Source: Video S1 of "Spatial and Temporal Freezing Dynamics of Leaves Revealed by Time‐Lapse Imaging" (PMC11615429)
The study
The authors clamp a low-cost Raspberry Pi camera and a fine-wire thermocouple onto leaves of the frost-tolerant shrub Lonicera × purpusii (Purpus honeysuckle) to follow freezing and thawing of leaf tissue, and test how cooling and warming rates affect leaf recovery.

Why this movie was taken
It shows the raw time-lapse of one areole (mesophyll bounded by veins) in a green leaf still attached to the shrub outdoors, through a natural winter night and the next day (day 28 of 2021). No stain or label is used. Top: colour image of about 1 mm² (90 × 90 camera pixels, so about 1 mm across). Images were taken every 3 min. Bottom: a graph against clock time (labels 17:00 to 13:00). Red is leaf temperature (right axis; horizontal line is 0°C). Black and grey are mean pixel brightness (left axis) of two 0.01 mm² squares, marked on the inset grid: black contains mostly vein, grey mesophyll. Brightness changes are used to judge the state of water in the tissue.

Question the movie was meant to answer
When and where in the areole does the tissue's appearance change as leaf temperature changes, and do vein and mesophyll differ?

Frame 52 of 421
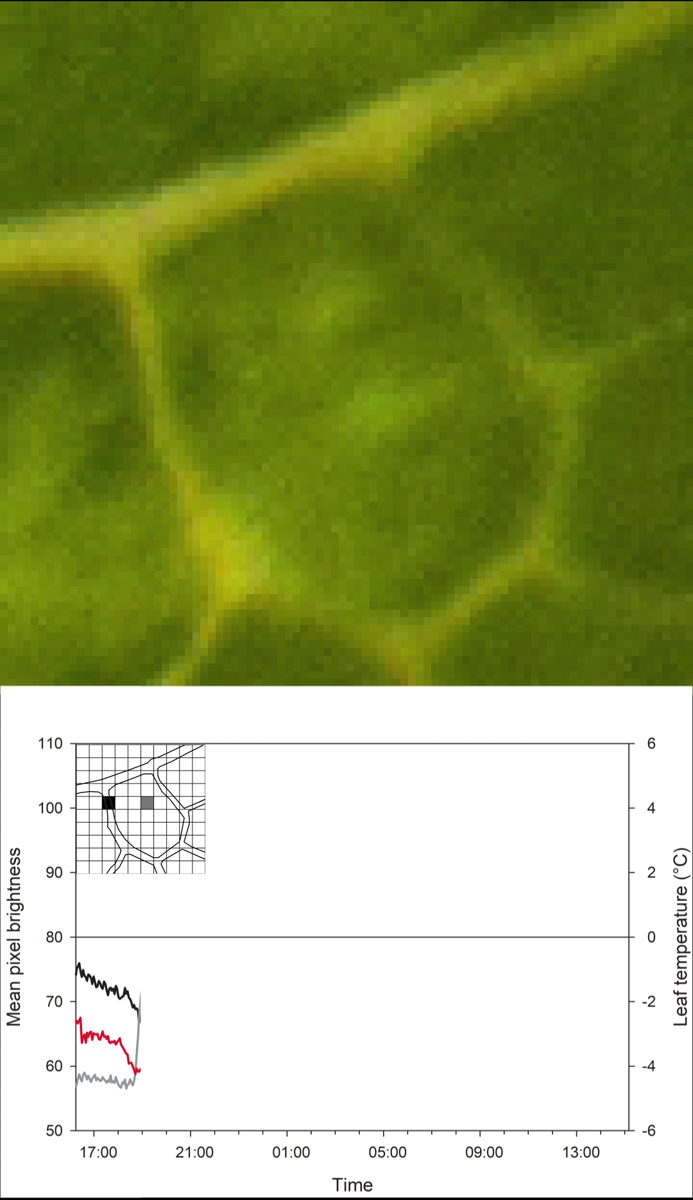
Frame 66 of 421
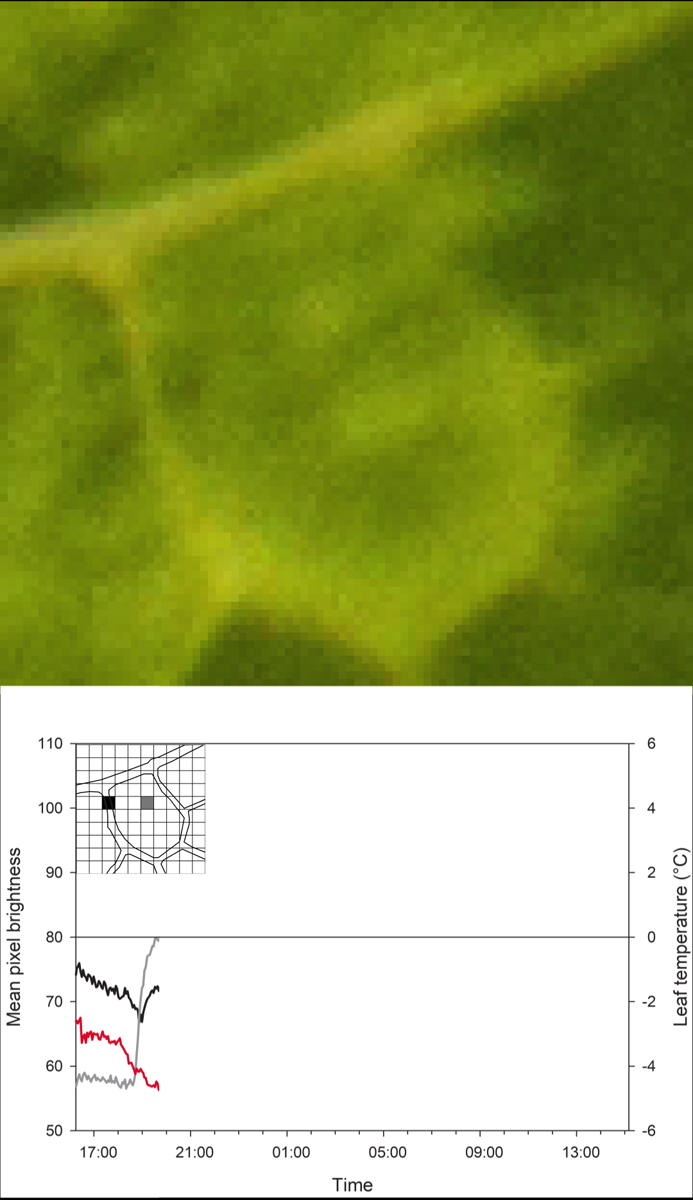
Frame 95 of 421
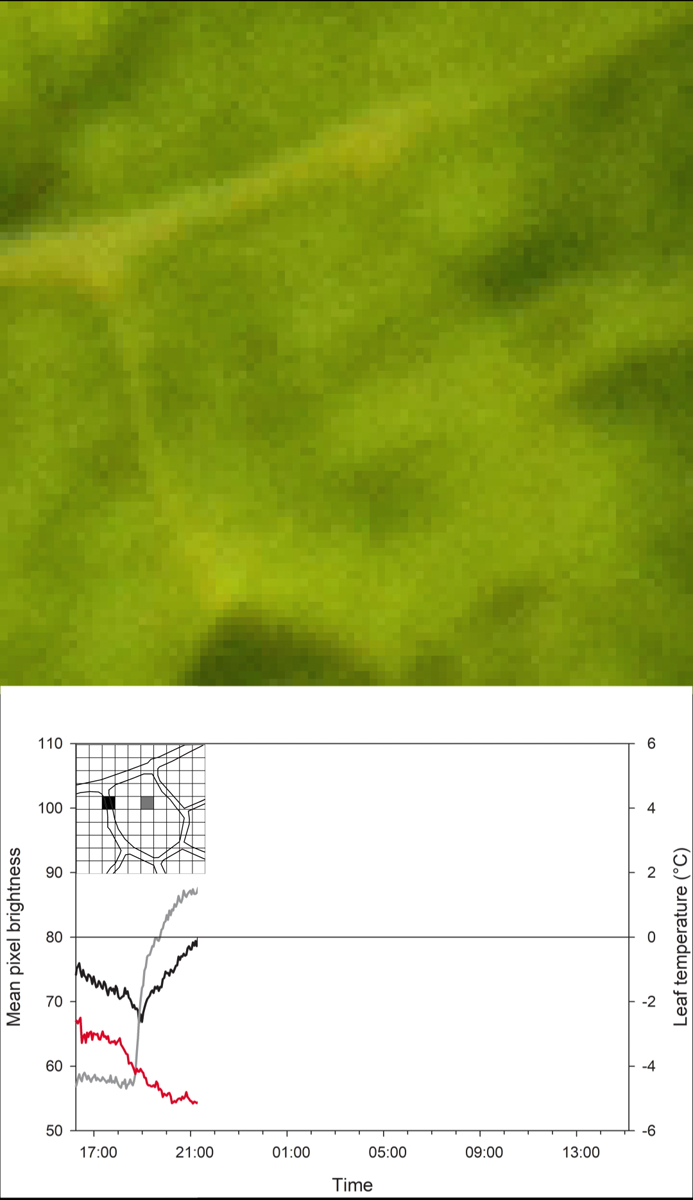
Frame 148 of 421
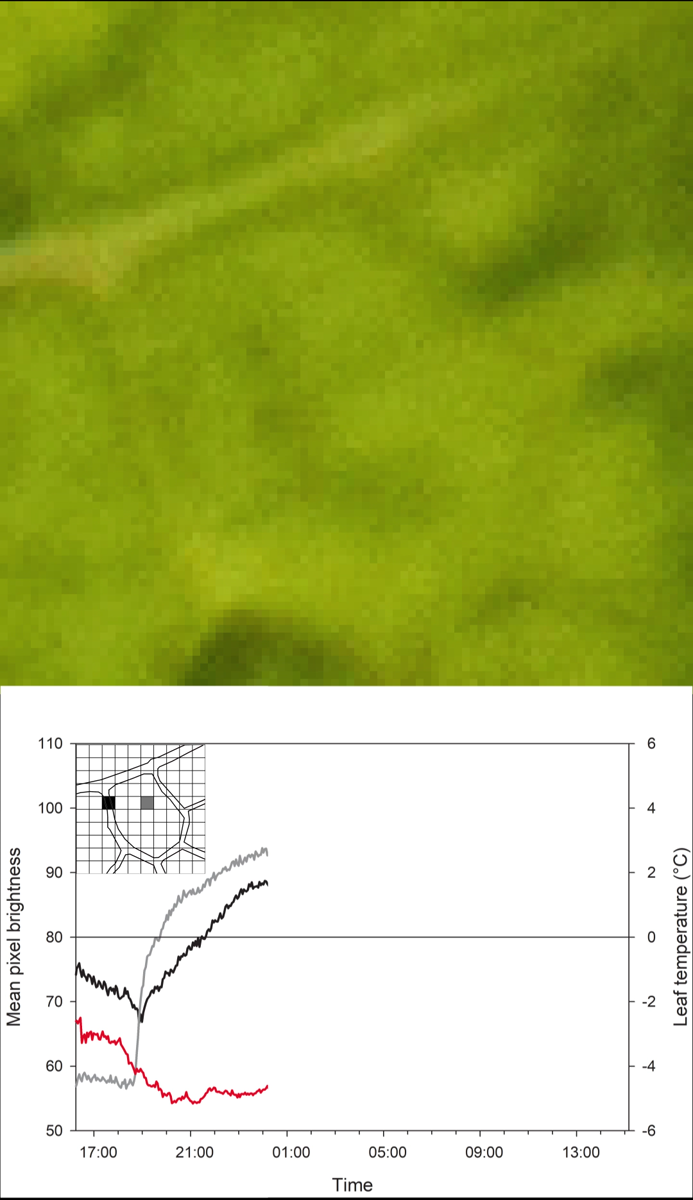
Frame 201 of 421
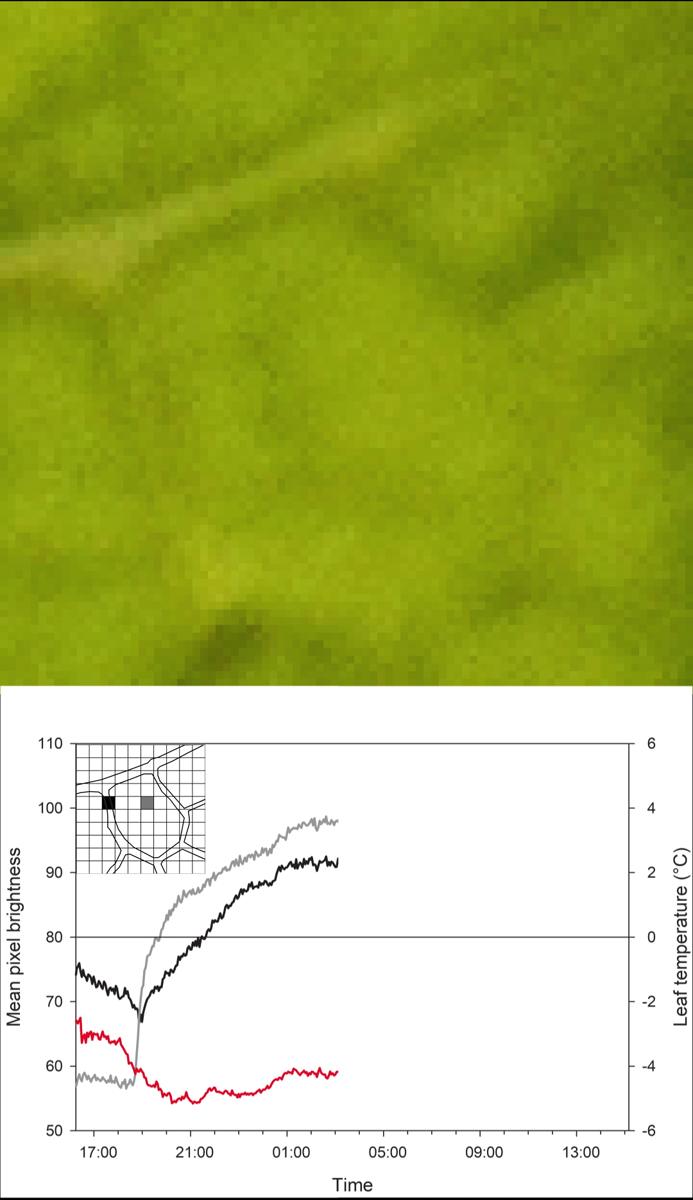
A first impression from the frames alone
The compartment that froze last thawed first. This areole stays as dark as before freezing for hours beside fully brightened tissue. It lightens mainly around midnight to 01:30, while the leaf is warming slightly, then darkens from about 09:30, ahead of its neighbours. A single temperature threshold cannot produce both the delay and the reversal. More concentrated sap, less air space and so less ice, or a slow ice entry path could. Lower melting-point sap would predict early thaw but not, by itself, late ice entry, so the pairing may reveal compartment-level differences in ice load. One areole, cut off by the image edge, is weak evidence.

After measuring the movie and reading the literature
Last leaf patch to freeze thawed first
In one honeysuckle leaf on one winter night, the patch between veins that turned frozen-looking last of eight was also the first of the eight to begin turning back, a pattern that can be seen but whose cause is untested.

Repeatability cannot be tested: there is one leaf, one night and no second movie. Sap, air space and ice were not measured, so the cause is untested.

When a frost-tolerant leaf freezes, ice grows outside the cells and draws water from them. In this film frozen tissue turns bright. The finding says that the small vein-bounded patch that brightened last also darkened first.

It did, against 7 of 7 other compartments. After drift correction it reached half-brightness near frame 154, soon after midnight, against frames 60-121 elsewhere. It began to darken at frame 327-328, near -3.6 C, against 332-350 elsewhere. An absolute threshold gives the same first place. Its lead over the next compartment is short, 5-9 frames, and the image edge cuts it off.

The order extends further, with exceptions. Of 28 pairs of compartments, 22 reverse, 4 do not and 2 tie. The left areole froze among the first and still thawed early. Without the two latest compartments the relation drops to -0.41, and inside the central areole there is none. Block-scale correlations of -0.53 to -0.81 therefore mostly reflect differences between regions rather than a rule at every scale.

The late compartment brightened by about 9 grey levels while the leaf warmed from -4.7 to -4.2 C; the central areole gained 2, so camera gain is excluded. Only this compartment shows it strongly; four of eight show no link between brightening and warming.

The paper holds much of this. Its text reports veins freezing colder and thawing earlier than mesophyll, and Fig. 1B/C and 1E/F plot both orders, with exceptions beside the midrib. It does not discuss compartments. A rebuild of its fixed squares reproduces the early thaw but shows late freezing in only one of two squares.

The best reading, at about 45%, is less or slower ice filling, with visible brightness saturating in well-filled tissue. Against it, brightness gain does not predict thaw time across compartments. Concentrated sap is a fair rival and, contrary to the first reader, predicts both late freezing and early thaw, but not brightening during warming. A vein barrier explains delay, not early thaw.

The nearest paper is the source itself; bamboo units bounded by veins also freeze separately, without a thaw order in what I read. What is left as new is modest: mesophyll compartments in one leaf mostly reversing order. Ranking the same areoles on the other recorded nights would decide whether this is a property of the areole.

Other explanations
1. More concentrated sap in late compartments (about 25%). For: gives late freezing and early thaw together, so the first reader's statement that it would not predict late freezing is too strong. Against: the bottom compartment brightened during slight warming, so its delay is not a plain temperature threshold.

2. Slow ice entry across bounding veins (about 15% alone). For: sharp vein-shaped edge of the dark patch for hours; delay without cooling. Against: does not by itself predict early thaw. May act together with the best reading.

3. Optical geometry: relief, shadow, blur near veins (about 12%). For: a residual dark strip lies along a vein through the night, vein spill-over contaminates fixed squares, and the compartment is cut by the image edge. Against: brightness returns to baseline after thaw (0.01); the block relation stays -0.53 and -0.52 after controlling for distance to a vein. That last test mixes compartments and cannot clear the bottom one alone.

4. Thermal gradient (under 5%). A plane explains 5% or less of the times, and a colder patch should freeze first and thaw last. Local temperature was not measured.

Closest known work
Nearest: PMC11615429 (source, opened in full). Same leaf, same night; maps both temperatures and reports veins freezing colder and thawing earlier. Left as new: the reversal between mesophyll compartments (22 of 28 pairs) and the bottom compartment's rise during warming (1 compartment clearly).

PMC4292310 (Sasa bamboo, opened at passages): vein-bounded units freeze one by one, with time as well as temperature. Differs: deep supercooling, lethal, -15 to -20 C, no thaw order in the passages read.

PMC9828361 (opened at passages): freeze dehydration varies with wall traits and air space between species, not areoles.

PMC7582304 (opened at passages): reversible ice masses in spongy tissue; no freeze-thaw ranking in the passages read.

PMC13242972 (review, opened at passages): solutes lower the melting point; no areole order found.

PMC6914373, PMC10107293: abstracts only.

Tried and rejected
Camera gain for the midnight rise: rejected. Repeated frames: none. Drift: real, corrected, results stable to region shifts. Small brightness range as cause of early thaw: rejected by absolute threshold and by control for range (-0.82). Planar thermal gradient: rejected.

Results against or of no use: rho falls to -0.41 without the two latest compartments; no relation within the central areole; gain does not predict thaw time across compartments (all). Brightening in step with warming is not general: correlation of rates over frames 110-210 is 0.67 in bottom, 0.51 upper-left, 0.35-0.38 in two, and about zero in four. Distance to vein alone does not predict freezing time (-0.02).

Failed tools: the automatic vein mask merged all compartments; a watershed leaked the bottom label into other tissue, so its per-label values for bottom, and any neighbour it invaded, are not used. Leaving the bottom out of the block grids removed only 3 or 0 blocks, so that check is empty. An apparent darkening below unfrozen level is only 2-3 levels in raw pixels and is not claimed. The 8 compartments were placed by hand.

